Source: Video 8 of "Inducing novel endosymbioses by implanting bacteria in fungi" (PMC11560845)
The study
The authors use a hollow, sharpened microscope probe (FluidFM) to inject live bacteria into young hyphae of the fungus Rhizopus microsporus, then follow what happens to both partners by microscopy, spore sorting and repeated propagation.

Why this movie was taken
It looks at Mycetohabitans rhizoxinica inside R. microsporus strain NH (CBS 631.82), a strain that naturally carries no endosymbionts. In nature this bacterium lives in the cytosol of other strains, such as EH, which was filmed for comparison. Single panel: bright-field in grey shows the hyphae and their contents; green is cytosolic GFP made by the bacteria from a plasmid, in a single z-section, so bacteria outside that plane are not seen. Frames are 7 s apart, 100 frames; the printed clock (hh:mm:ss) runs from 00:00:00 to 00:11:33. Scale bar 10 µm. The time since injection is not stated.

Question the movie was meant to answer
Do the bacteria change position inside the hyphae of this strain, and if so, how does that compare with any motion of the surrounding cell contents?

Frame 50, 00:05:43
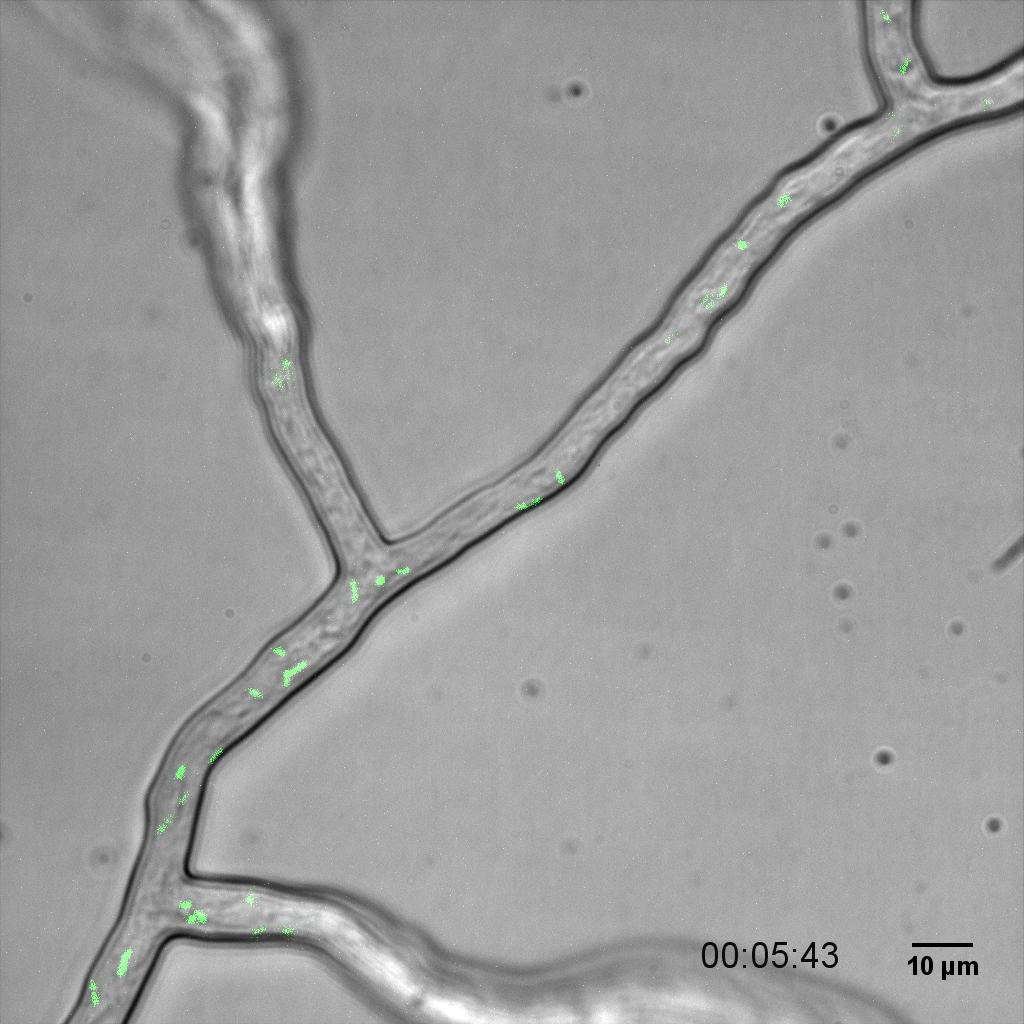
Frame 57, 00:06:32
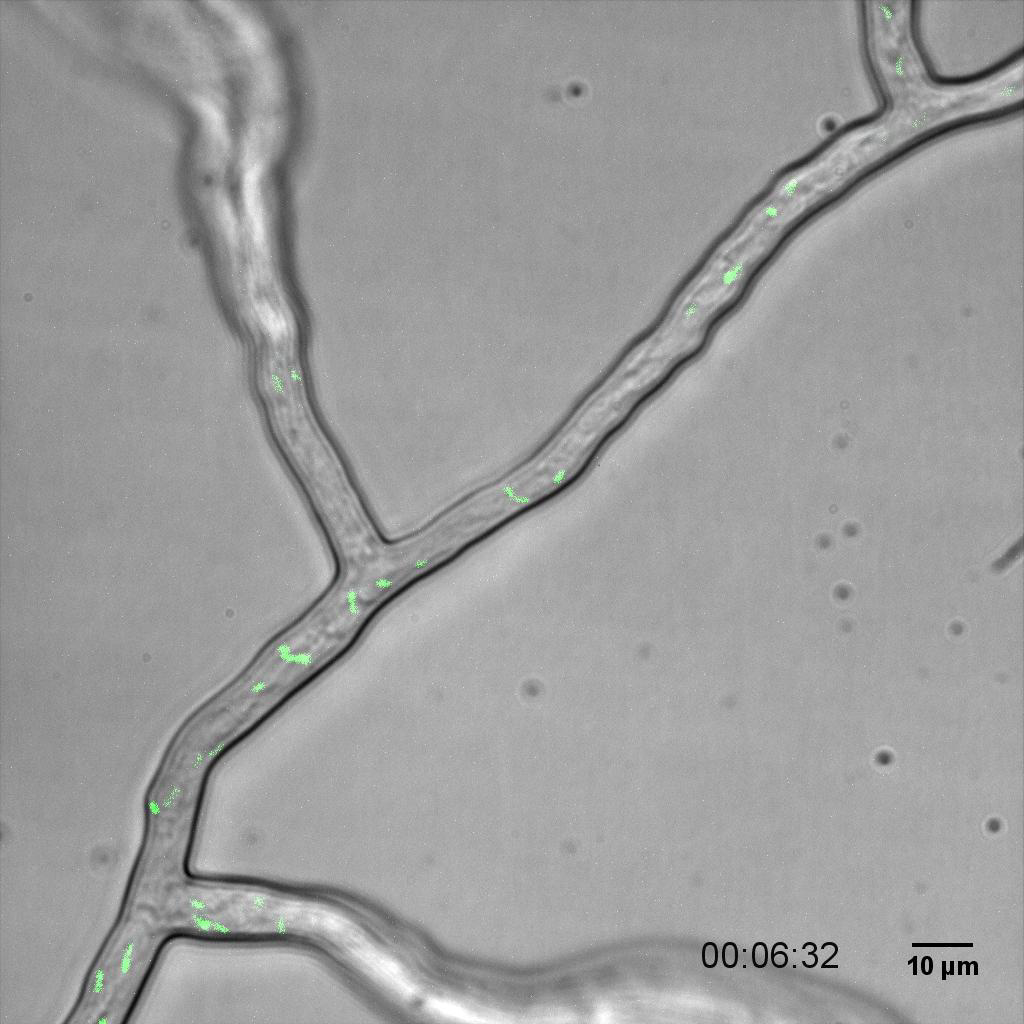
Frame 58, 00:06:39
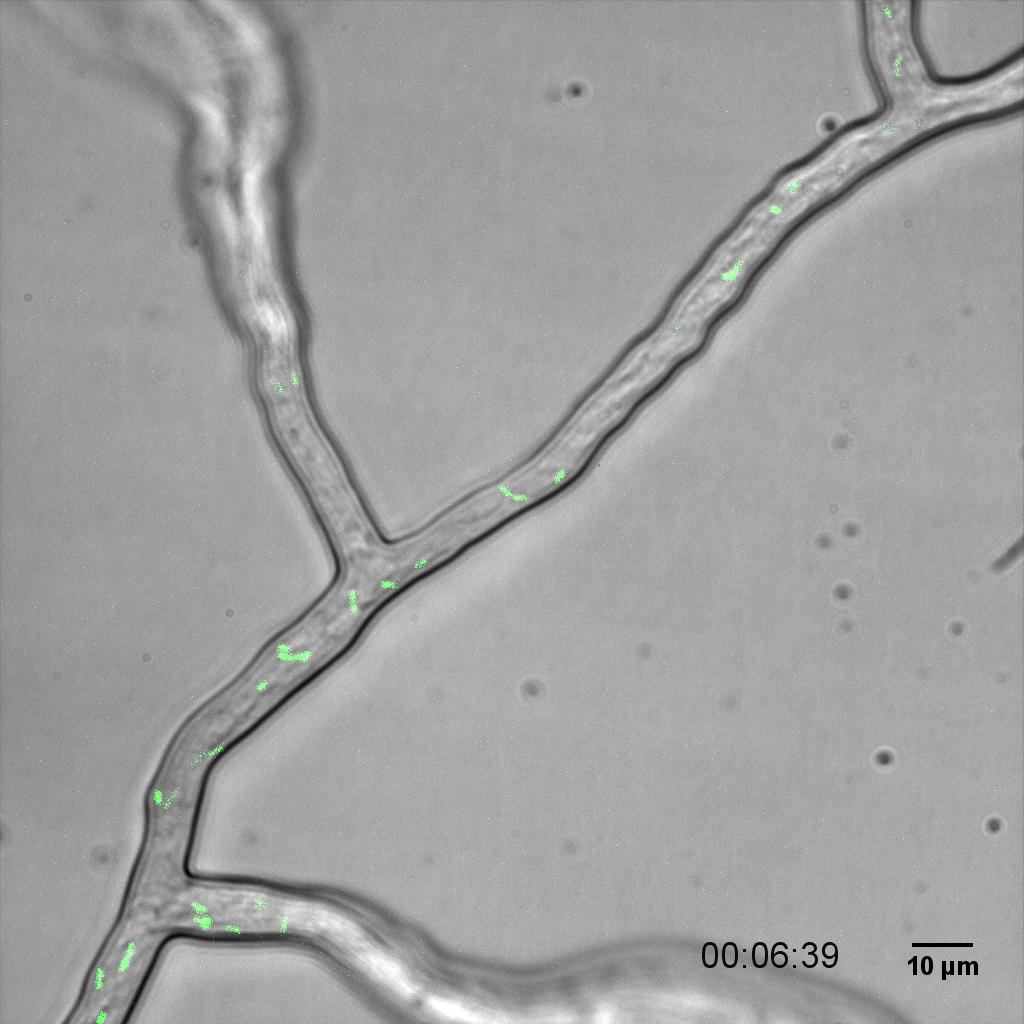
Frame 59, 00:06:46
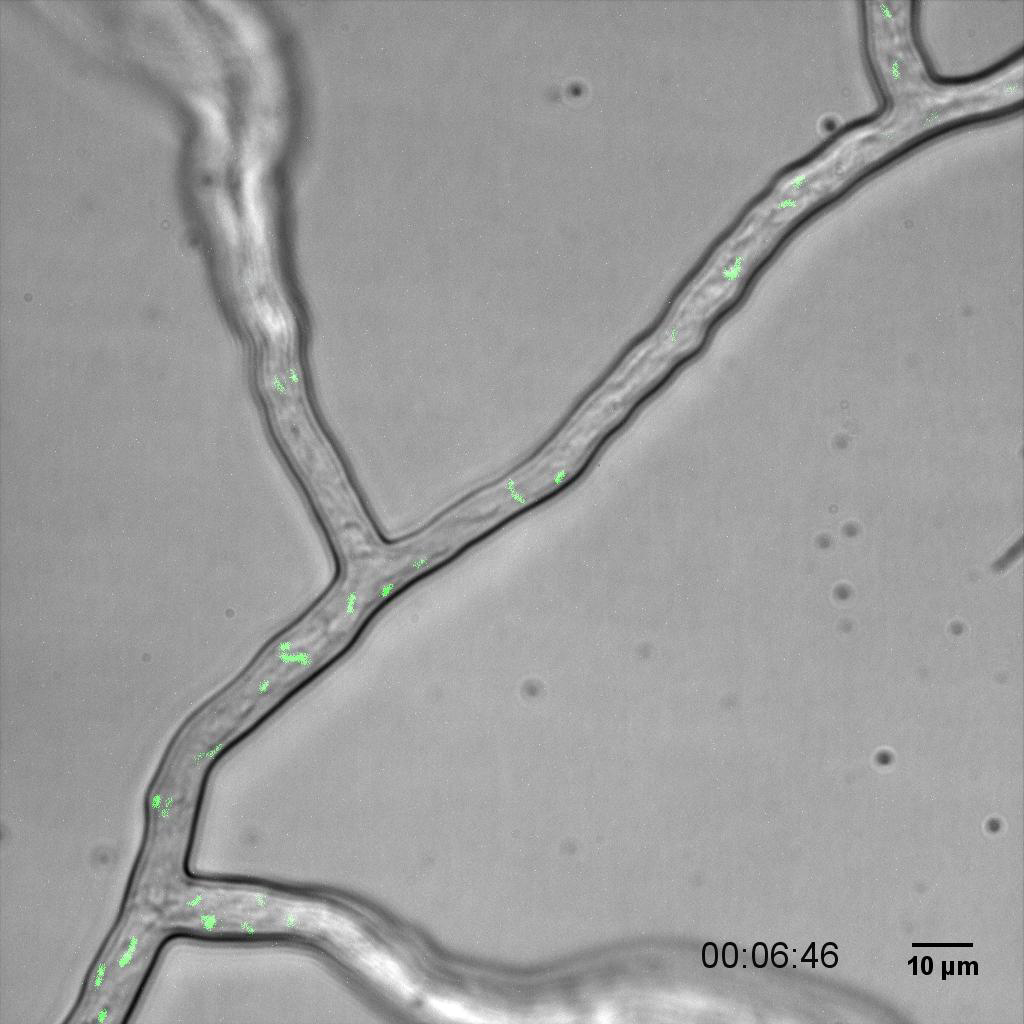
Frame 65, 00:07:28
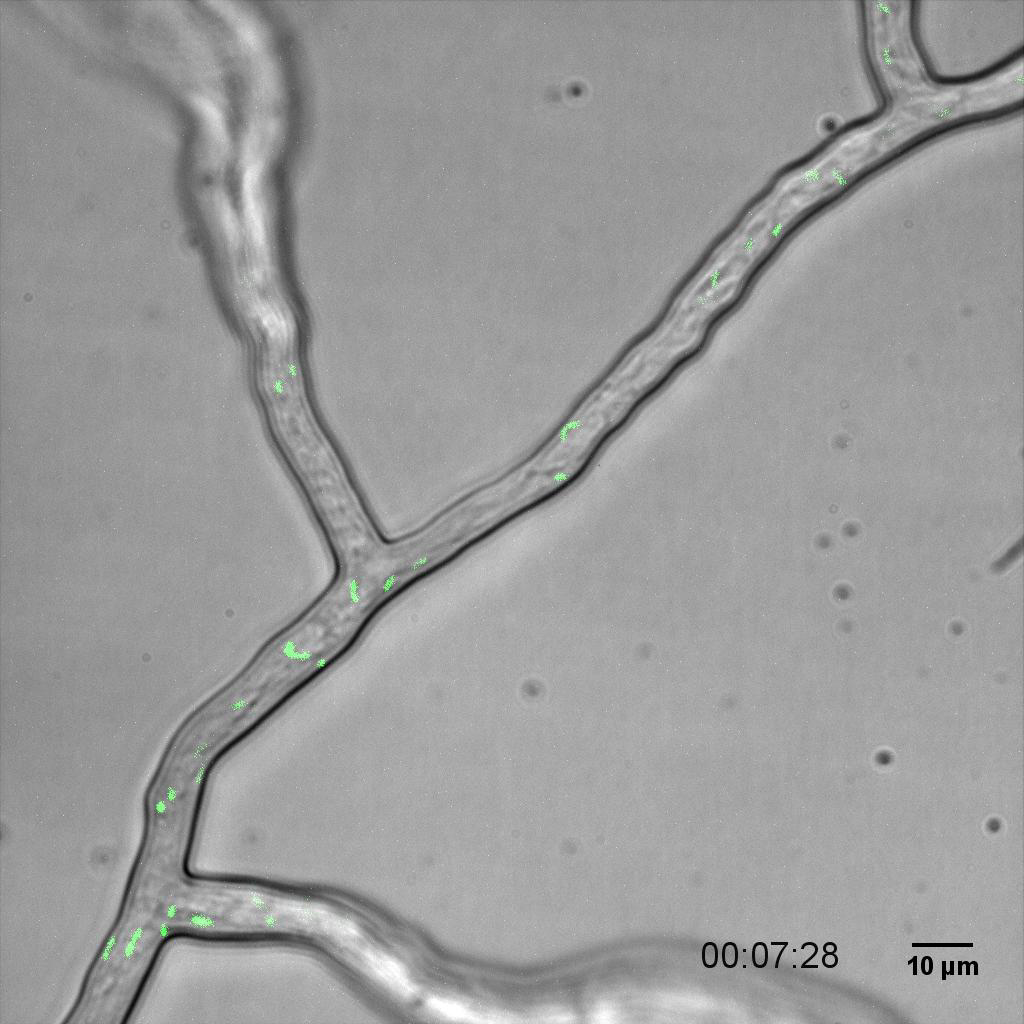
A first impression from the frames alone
Single bacteria run about ten times faster than the cytoplasm, in both directions, past stationary neighbours. Seen: opposite runs of about 15 and 18 µm pass through the upper branch within seconds (near 1.1–1.2 µm/s, frames 45–50). Later, one rod travels about 32 µm in 49 s (frames 81–88) past several bacteria that hardly move. Granules beside them creep at only 0.04–0.07 µm/s. A flow filling the tube cannot do this. Inference: motor-driven pulling, directly or through an attached host organelle, is likeliest. If so, a strain with no resident symbiont still moves this bacterium on its own transport system, which would mean the capacity does not need co-adaptation. Narrow local streams and bacterial self-propulsion remain possible.

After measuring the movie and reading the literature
Bacteria outrun the cytoplasm, as authors already reported
In one filmed hypha of a fungal strain that normally carries no bacteria, a few implanted bacteria at a time make runs of about 1 micrometre per second in both directions while the visible cell contents creep at about 0.05; the source paper already says this in the caption of this movie, and the cause was not tested in this strain.

No test of cause was made in this strain: no inhibitor, bead, killed cell or filament label in NH. What follows separates what is seen from what is inferred.

Seen, in one hypha: most bacteria drift slowly toward the upper right with the cytoplasm. A few at a time make sudden runs either way. With stage drift removed and the hypha straightened, the kymograph shows slow traces parallel to the bright-field granules, broken by steep runs, pauses and reversals. Of 1722 linked steps, 73 exceed 0.5 µm/s, 41 right and 32 left.

All three runs named by the first reader are there. A long object goes right at 1.1 µm/s for two steps and then slows, while a dim cell goes left at up to 1.6 µm/s along the same wall. In frame 44 they appear to merge and pass: the blob's GFP sum matches the two objects before it, although the dim cell looks brighter afterwards, so its earlier identity is likely rather than certain. In frames 81–88 another rod covers 33.5 µm in 49 s past three neighbours moving at 0.06–0.09 µm/s. Granules creep at a median of 0.03–0.05 µm/s, and 249 of 249 imposed whole-texture shifts were recovered. That control does not cover a thin stream, and some windows at the runs could not be matched.

A flow filling the tube cannot explain the runs. Motor transport is the best inference, at about 80%. It borrows from strain EH, where fast steps fall from 13.3% to 1.9% under ciliobrevin D and return only to 5.9%, while DMSO varies between 4.4 and 10.0%. Narrow streams and self-propulsion are unlikely, not excluded. The claim that no co-adaptation is needed goes too far: this bacterium is a natural partner of the same fungal species.

None of this is new. The caption of this movie says that the bacteria move bidirectionally, faster than the bulk flow, with and against it. The Results call the dynamics in NH similar to EH, and the Discussion proposes microtubule transport or hitchhiking, citing this video. A referee noted it too. Fig. 2 plots no speeds. I add numbers and one apparent head-on pass. A lower run frequency in NH than EH is not established, since EH germlings alone span 4.4 to 13.3% in video 4.

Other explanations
Flow filling the tube: under 2% for the runs, because opposite runs coincide while the visible granules hardly move. It does account for the slow rightward drift of most bacteria.

Narrow local streams: about 8%. Against: two opposite streams would have to share one wall lane; resolved neighbouring windows mostly read 0–0.12 µm/s. For: the positive control shifted the whole texture, not a thin lane, and several windows at the runs gave no usable correlation (e.g. 43–44 and 45–46), so a thin stream could be missed at 7 s.

Bacterial self-propulsion: about 8%. Untested in NH; the stop under ciliobrevin D in EH argues against it.

Artefact (linking errors, cells entering or leaving the plane): under 4% for the existence of runs; intermediate positions are seen in successive frames and runs repeat. Single links at frames 44, 49 and 85 are less certain.

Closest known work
PMC11560845 (opened; source and nearest): same movie, same phenomenon, same explanation. Left as new: only numbers and one apparent head-on pass.
PMC12663227 (opened by keyword, returned only references; abstract seen): Ralstonia pickettii implanted in endosymbiont-free R. microsporus; movement not assessed by me.
PMC4166002 (opened by keyword, returned only references): entry of this bacterium into the fungus; no movement passage returned.
PMC9882315, PMC5176036 (search openings only): bidirectional organelle hitchhiking or early-endosome-driven motion in other fungi; organelles, not bacteria.

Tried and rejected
First kymograph used a misplaced centreline; redone. One rod splitting into two runners was replaced by a head-on pass on the GFP sums. Reading frames 81–88 as a 12 µm move beside the branch was wrong; the long run is in the upper hypha. Bright-field windows over 0.3 µm/s (26 of 2253, and scattered values up to 1.5) were considered as moving organelles; I did not check each, and they may be mismatches or real fast organelles. E. coli in NH as a negative control failed: minutes-to-hours sampling. Sampled video 7 frames show only injection.

